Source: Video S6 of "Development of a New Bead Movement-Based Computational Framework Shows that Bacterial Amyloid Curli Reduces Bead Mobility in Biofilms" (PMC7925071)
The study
The authors add 1-µm fluorescent glyoxylate beads to bacterial biofilms, image them by confocal microscopy and track the beads in 3D over time. They compare Enterococcus faecalis, Salmonella Typhimurium and Escherichia coli, and mutants lacking the amyloid fibre curli, to ask about biofilm material properties.

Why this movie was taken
It is one of six time-lapses, one per biofilm type. From file order and text it is most likely the E. coli UTI89 csgBA (curli) mutant, grown on a glass coverslip and inverted onto a slide well; the paper's video numbering is inconsistent, so the strain is not certain. Green: SYTO 9, which stains bacterial DNA, not the rest of the cell or the matrix. Red: beads. Single 3D view in a green outline box with axis numbers. Slices 0.5 µm apart, pixels 0.48 µm, biofilm about 18-20 µm thick. Each 3D stack took about 50-60 s; 20 stacks, about 18-20 min. No flow applied. No clock; the file may repeat the series.

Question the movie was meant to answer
How, if at all, do the beads and the biofilm change position over time?

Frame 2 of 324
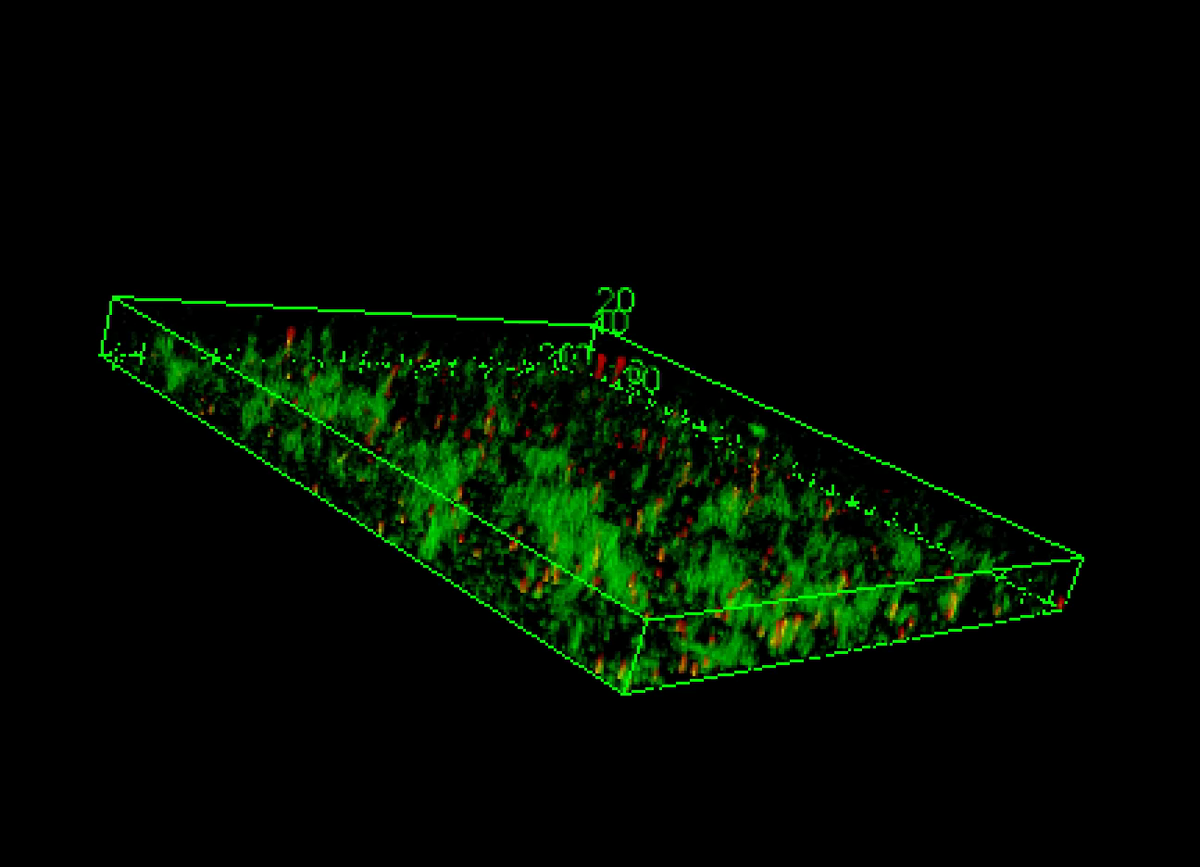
The biofilm is a patchy community of bacteria, probably the curli-less E. coli UTI89 mutant, with micrometre-sized beads already scattered through it. SYTO 9 on DNA shows dense cell clusters separated by sparser regions. Those dark gaps need not be empty, since they could hold unstained matrix as well as fluid.

In wild-type E. coli biofilms, CsgB nucleates CsgA into curli fibres that bind cells to one another and to surfaces, alongside cellulose and other adhesins. Deleting csgBA removes the curli, so any cohesion here must come from the remaining polymers, pili and cell packing.

The beads, about as wide as a bacterium, test that cohesion. A free 1-µm bead in water would diffuse roughly 10 µm in the minute between stacks, whereas a bead held in a stiff network would barely move. Beads and cells shifting together would instead suggest that the whole biofilm is flowing, settling or drifting.

At this starting point, beads lie both among cell clusters and in the gaps, and many overlap SYTO 9 signal, though projection alone can cause overlap. Most are stretched along the depth axis, largely from poor axial resolution, so their shape does not establish motion. One frame cannot yet say whether they are trapped or mobile.

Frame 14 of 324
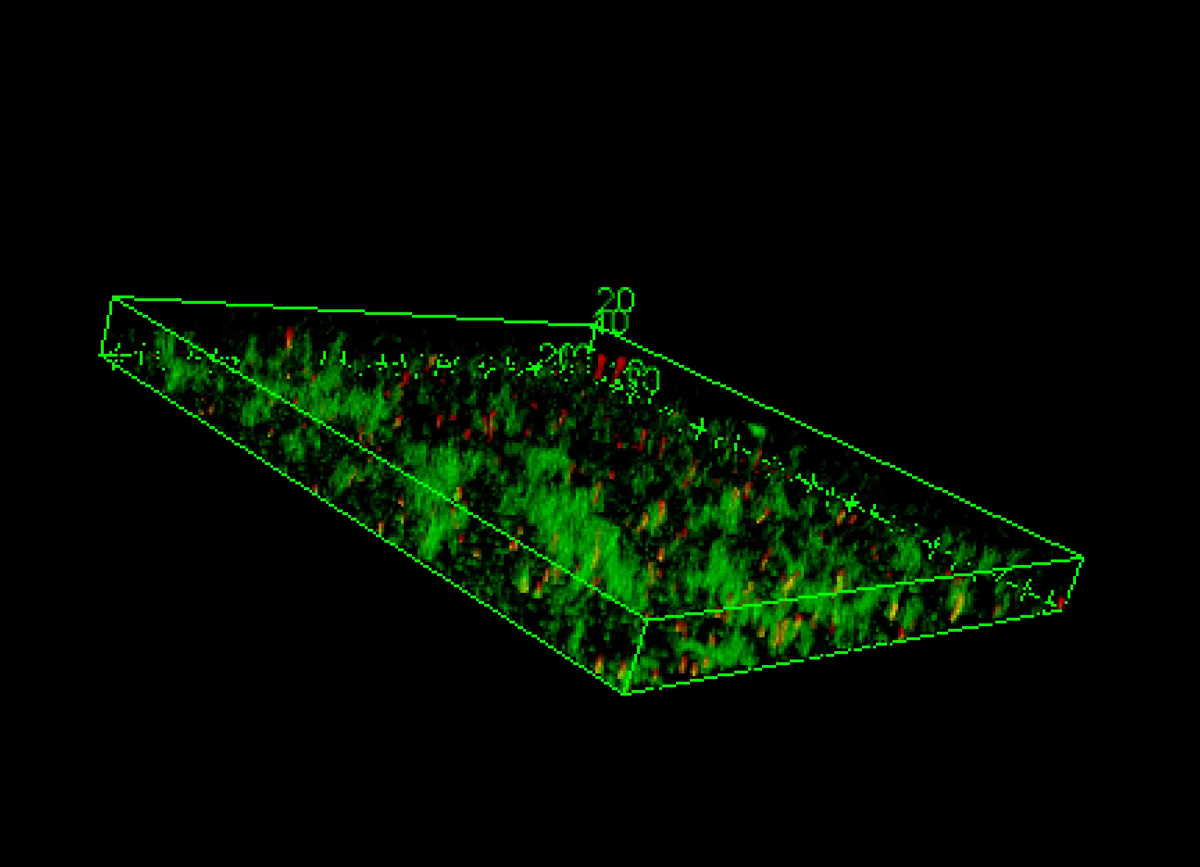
The biofilm holds most of its beads while a minority change position, so its cohesion appears uneven. The large cell clusters keep their places and outlines, and many beads keep the same neighbours, including the pair at the far corner and those along the near edge. This interval probably spans about one stack, or a few if the series repeats. A freely diffusing bead should have wandered several micrometres, so these are probably held by matrix, packed cells or the glass.

Other beads have changed. The long streak beside the left cluster has given way to fainter spots, a bead next to the central cluster has disappeared, and a new one has appeared in a sparse area nearby. Because neighbouring beads stayed put, whole-sample drift does not explain this. Probably these beads sit in fluid pockets or weak matrix, though individual tracks cannot be linked across such a gap. The longest streaks may therefore include motion during the depth scan, not just axial blur.

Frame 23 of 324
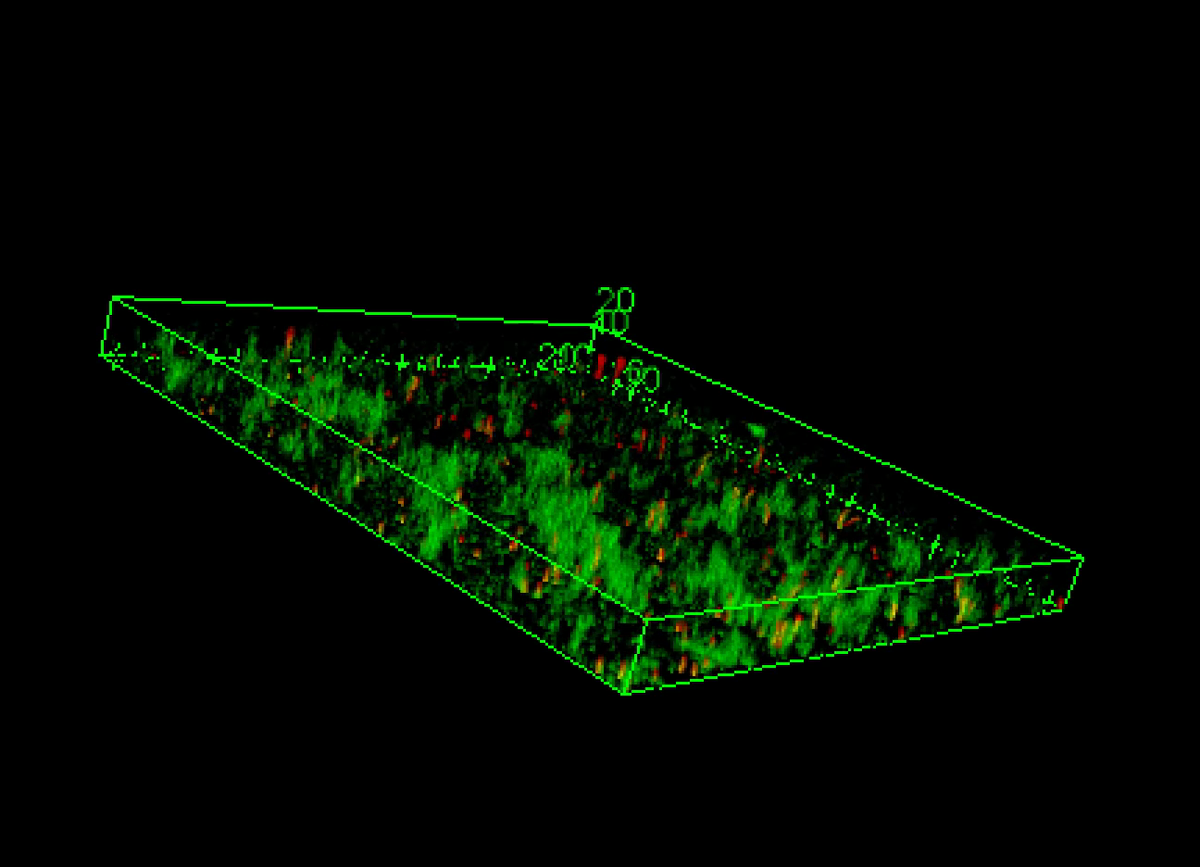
The biofilm's large clusters keep their places, but its smaller cell patches now rearrange together with some beads, so the loose parts of the community itself are probably mobile. Over what is likely one more stack, the central clusters, the bead pair at the far corner and most near-edge beads stay put, so there is no common drift or flow.

Near the right-hand end, one bead streak becomes bent and broader while the SYTO 9 patch around it changes shape. A small patch on the left flank also takes a more upright form, and new SYTO 9 signal appears in the sparse far region, where a bead fades from view.

Beads and cells changing together suggest small aggregates wobbling on weak tethers, probably driven by thermal motion or by swimming cells, rather than beads wandering alone through fluid. Without curli, such aggregates may be only weakly bound, but no wild type is shown here. Cells moving during the depth scan could also distort these outlines.

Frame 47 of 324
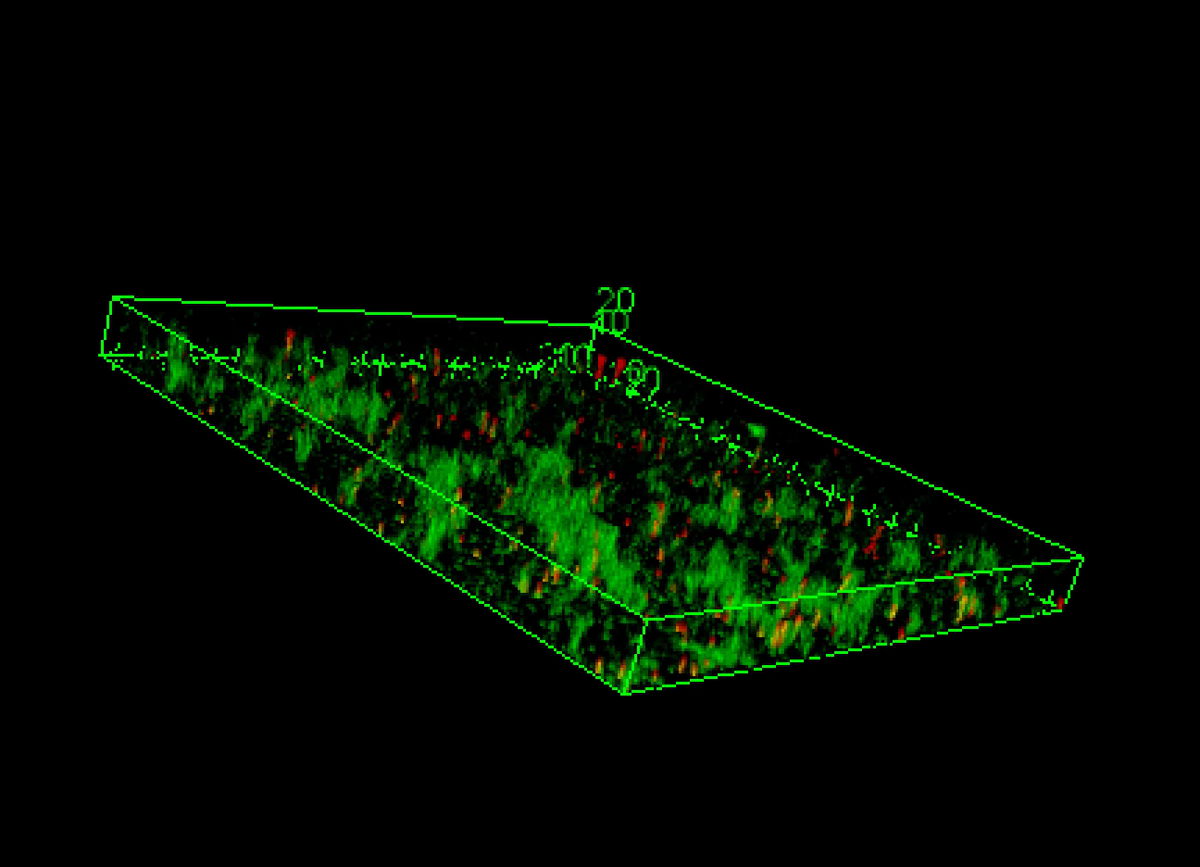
The biofilm keeps its framework fixed while a loosely held fraction keeps jittering, and over two further stacks that jitter does not build into flow or spreading. The central clusters and many near-edge beads hold position among the cells, so even this probably curli-less community retains local cohesion. The far-corner bead pair is also still, but it lies in a corner with almost no SYTO 9 signal, perhaps stuck to glass, so it argues against a large sample shift and says little about matrix strength.

In the sparser region beyond the near-right clusters, a bead-bearing aggregate tilts and then stands more upright without leaving its place. This fits the earlier idea of weakly tethered clumps. Nearby, a forked bead group gives way to separate streaks, one of them jagged. The jagged streak's lower end overlies a bead that already stood there, so it is at least two beads; its kinked upper part, however, probably records sideways movement between slices, since an immobile bead should blur into a straight streak.

A few spots appear among the cells and persist into the next stack. Mobile beads may therefore lodge temporarily in matrix or between cells, but their origins cannot be traced at this sampling rate.

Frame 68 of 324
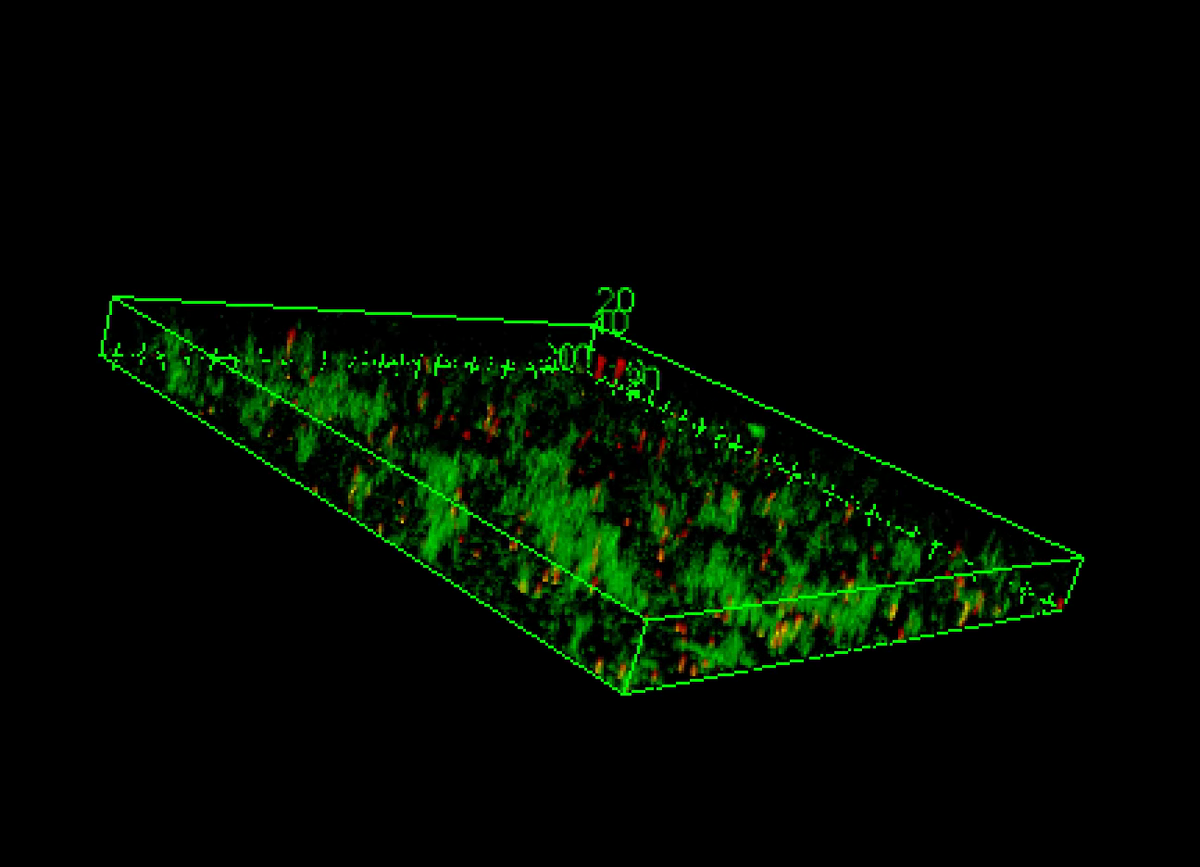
The biofilm's weakly held bead fraction keeps turning over while its cell framework stays put, and the contrast between the two now sharpens. Within a single stack, about a minute, the jagged streak beside the sparse far-right region is gone. The small spot left at its foot sits exactly where a bead already stood two stacks before, so a held bead remains while the mobile one, or ones, probably diffused away or left the imaged depth. Straight streaks in the near-edge clusters stay in place. This supports the earlier reading that the kinked part recorded sideways motion during the depth scan. A streak along the far-left edge also fades, while new bead streaks appear at the right-hand end, so beads arrive as well as leave.

A third behaviour lies between these extremes. Among the small cell patches, several bent streaks straighten or shift slightly but remain beside the same cells. These beads are probably confined in soft pockets or on flexible tethers, rattling without escaping.

The large clusters do not deform or spread, so the bead changes reflect local release and exchange, not flow of the community. Whether missing curli makes these pockets looser cannot be judged without wild type.

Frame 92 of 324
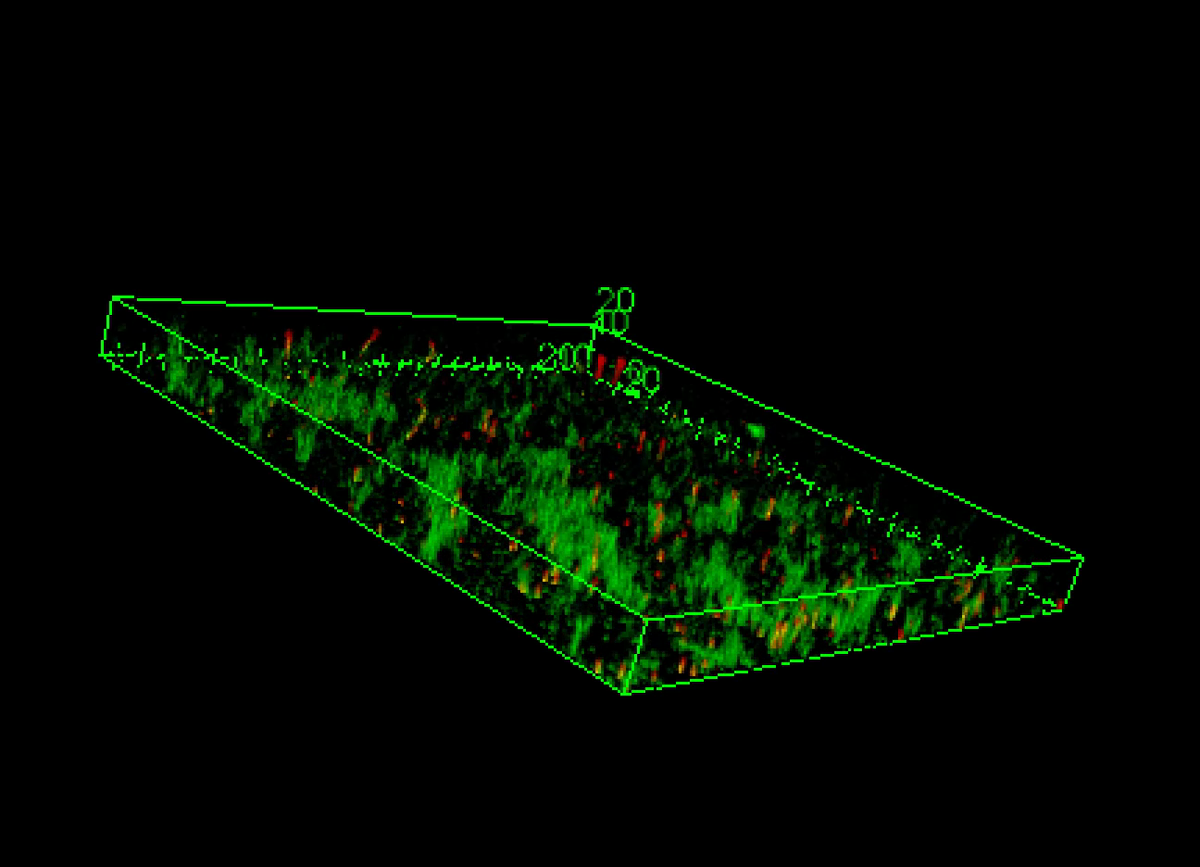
The biofilm's loosely held beads now move far enough to leave traces of their paths, while the cell framework beside them holds still. Over two stacks, a bead streak appears in the sparse far-left fringe, followed by a second, strongly slanted one. Between the back-left and central clusters, separate bead streaks give way to one long, curved streak. The small round beads and bead pair next to it stay in place, so the movement is local, not flow.

Depth slices are taken in sequence, so a smooth curve probably records a bead sliding sideways over many seconds. A free bead should jump over a micrometre between slices and scatter, so this one is probably slowed by soft matrix or a tether, although overlapping beads could mimic it.

SYTO 9 signal follows parts of these streaks, perhaps from attached cells. The pair in the nearly cell-free far corner shines strongly in the bead channel with almost no SYTO 9 signal, so simple bleed-through or dye on every bead is unlikely, though overlap in projection remains possible. Another streak beside the central cluster appears and then vanishes, consistent with brief capture or passage.

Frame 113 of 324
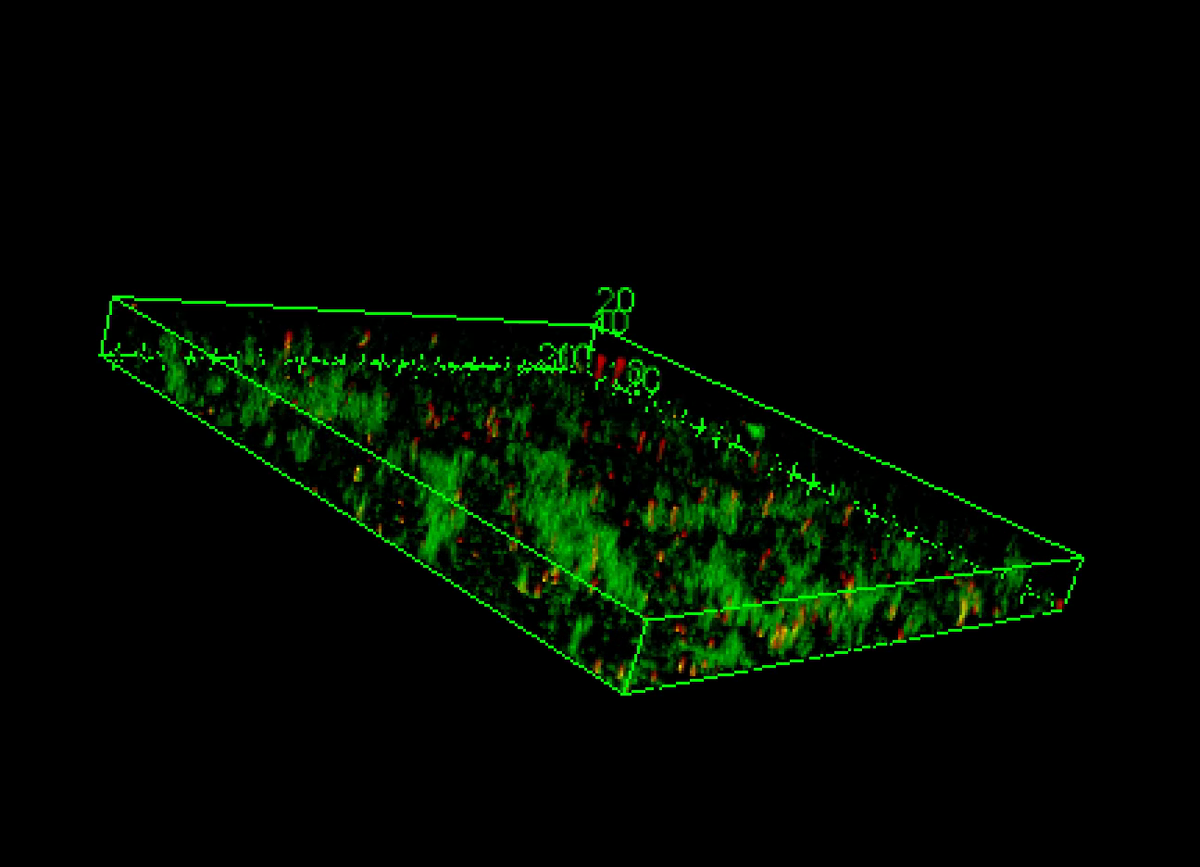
The biofilm keeps exchanging beads between mobile and held states, and this time several settle. Over probably two stacks, the broad bead mass beside the sparse centre-right patch resolves into two separate, straight streaks next to small cell patches. It was therefore probably at least two beads close together, or beads in motion, which then separated and slowed within the matrix.

On the near-right cluster, bead signal builds at one spot and persists into the next stack, and a small bead also appears nearby and stays. Both fit capture by cells or matrix, though their arrivals were not seen.

The long curved streak and the far-left slanted one give way to shorter, separate spots. Their loss supports sideways motion during the depth scan, as suggested earlier. The far-corner pair and most near-edge beads still hold position, and the large clusters neither spread nor drift. Retention therefore looks local, probably set by how tightly cells and remaining polymers surround each bead.

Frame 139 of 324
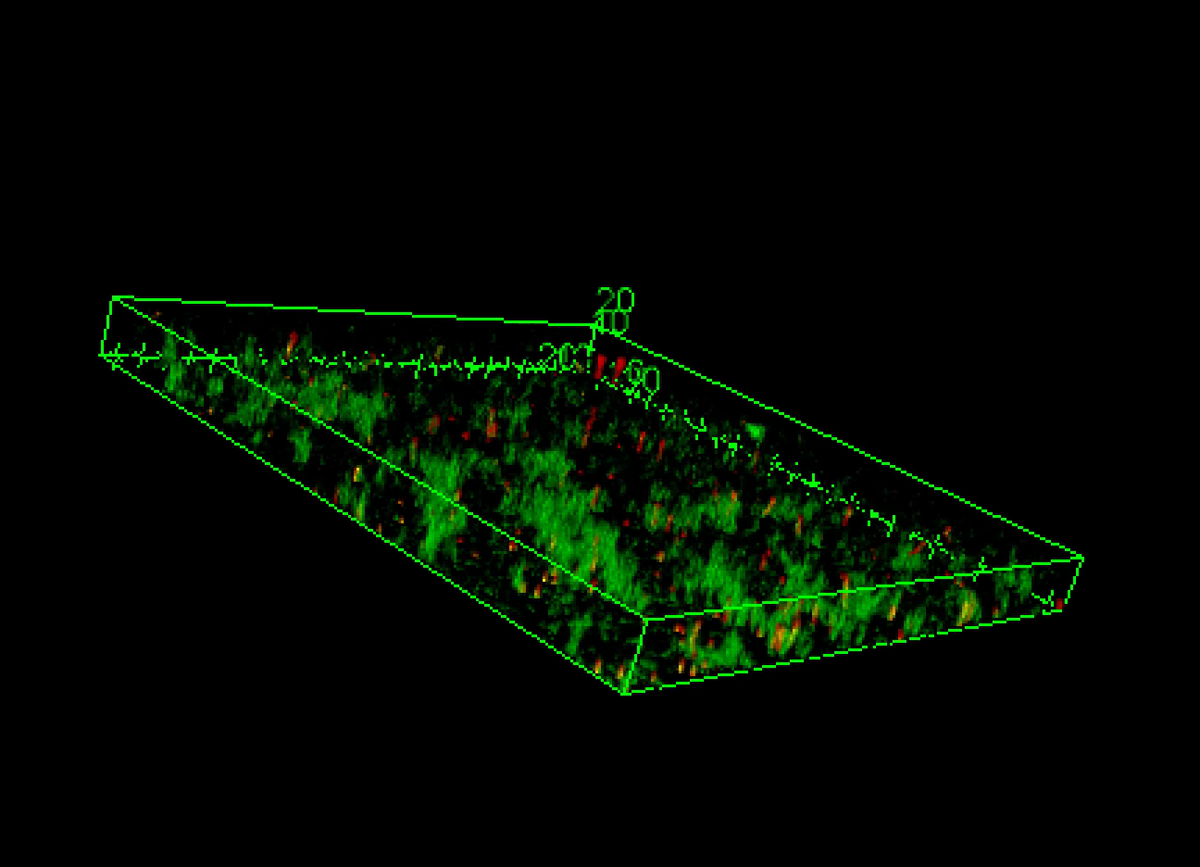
The biofilm keeps holding most of its beads, but some hold is temporary while other beads become more firmly seated. On the near-right cluster, the bead signal that built up earlier narrows over probably two stacks from a forked, broad form into one straight streak at the same spot. This supports capture, with the bead probably losing sideways freedom among cells and matrix, or a second bead leaving. Near the front corner, a faint new streak strengthens beside the cells, another possible capture.

Retention fails elsewhere. The two streaks that seemed to settle by the centre-right patch weaken and change shape, so my earlier reading of settling was too firm; they were probably only briefly held. A nearby streak tilts, then shrinks to a spot, while another turns more upright without leaving its cells, as a tethered bead would.

Beads also gather beside the sparse far-right patch, first one and then two slanted streaks. The far-corner pair and large clusters remain fixed, arguing against bulk flow.

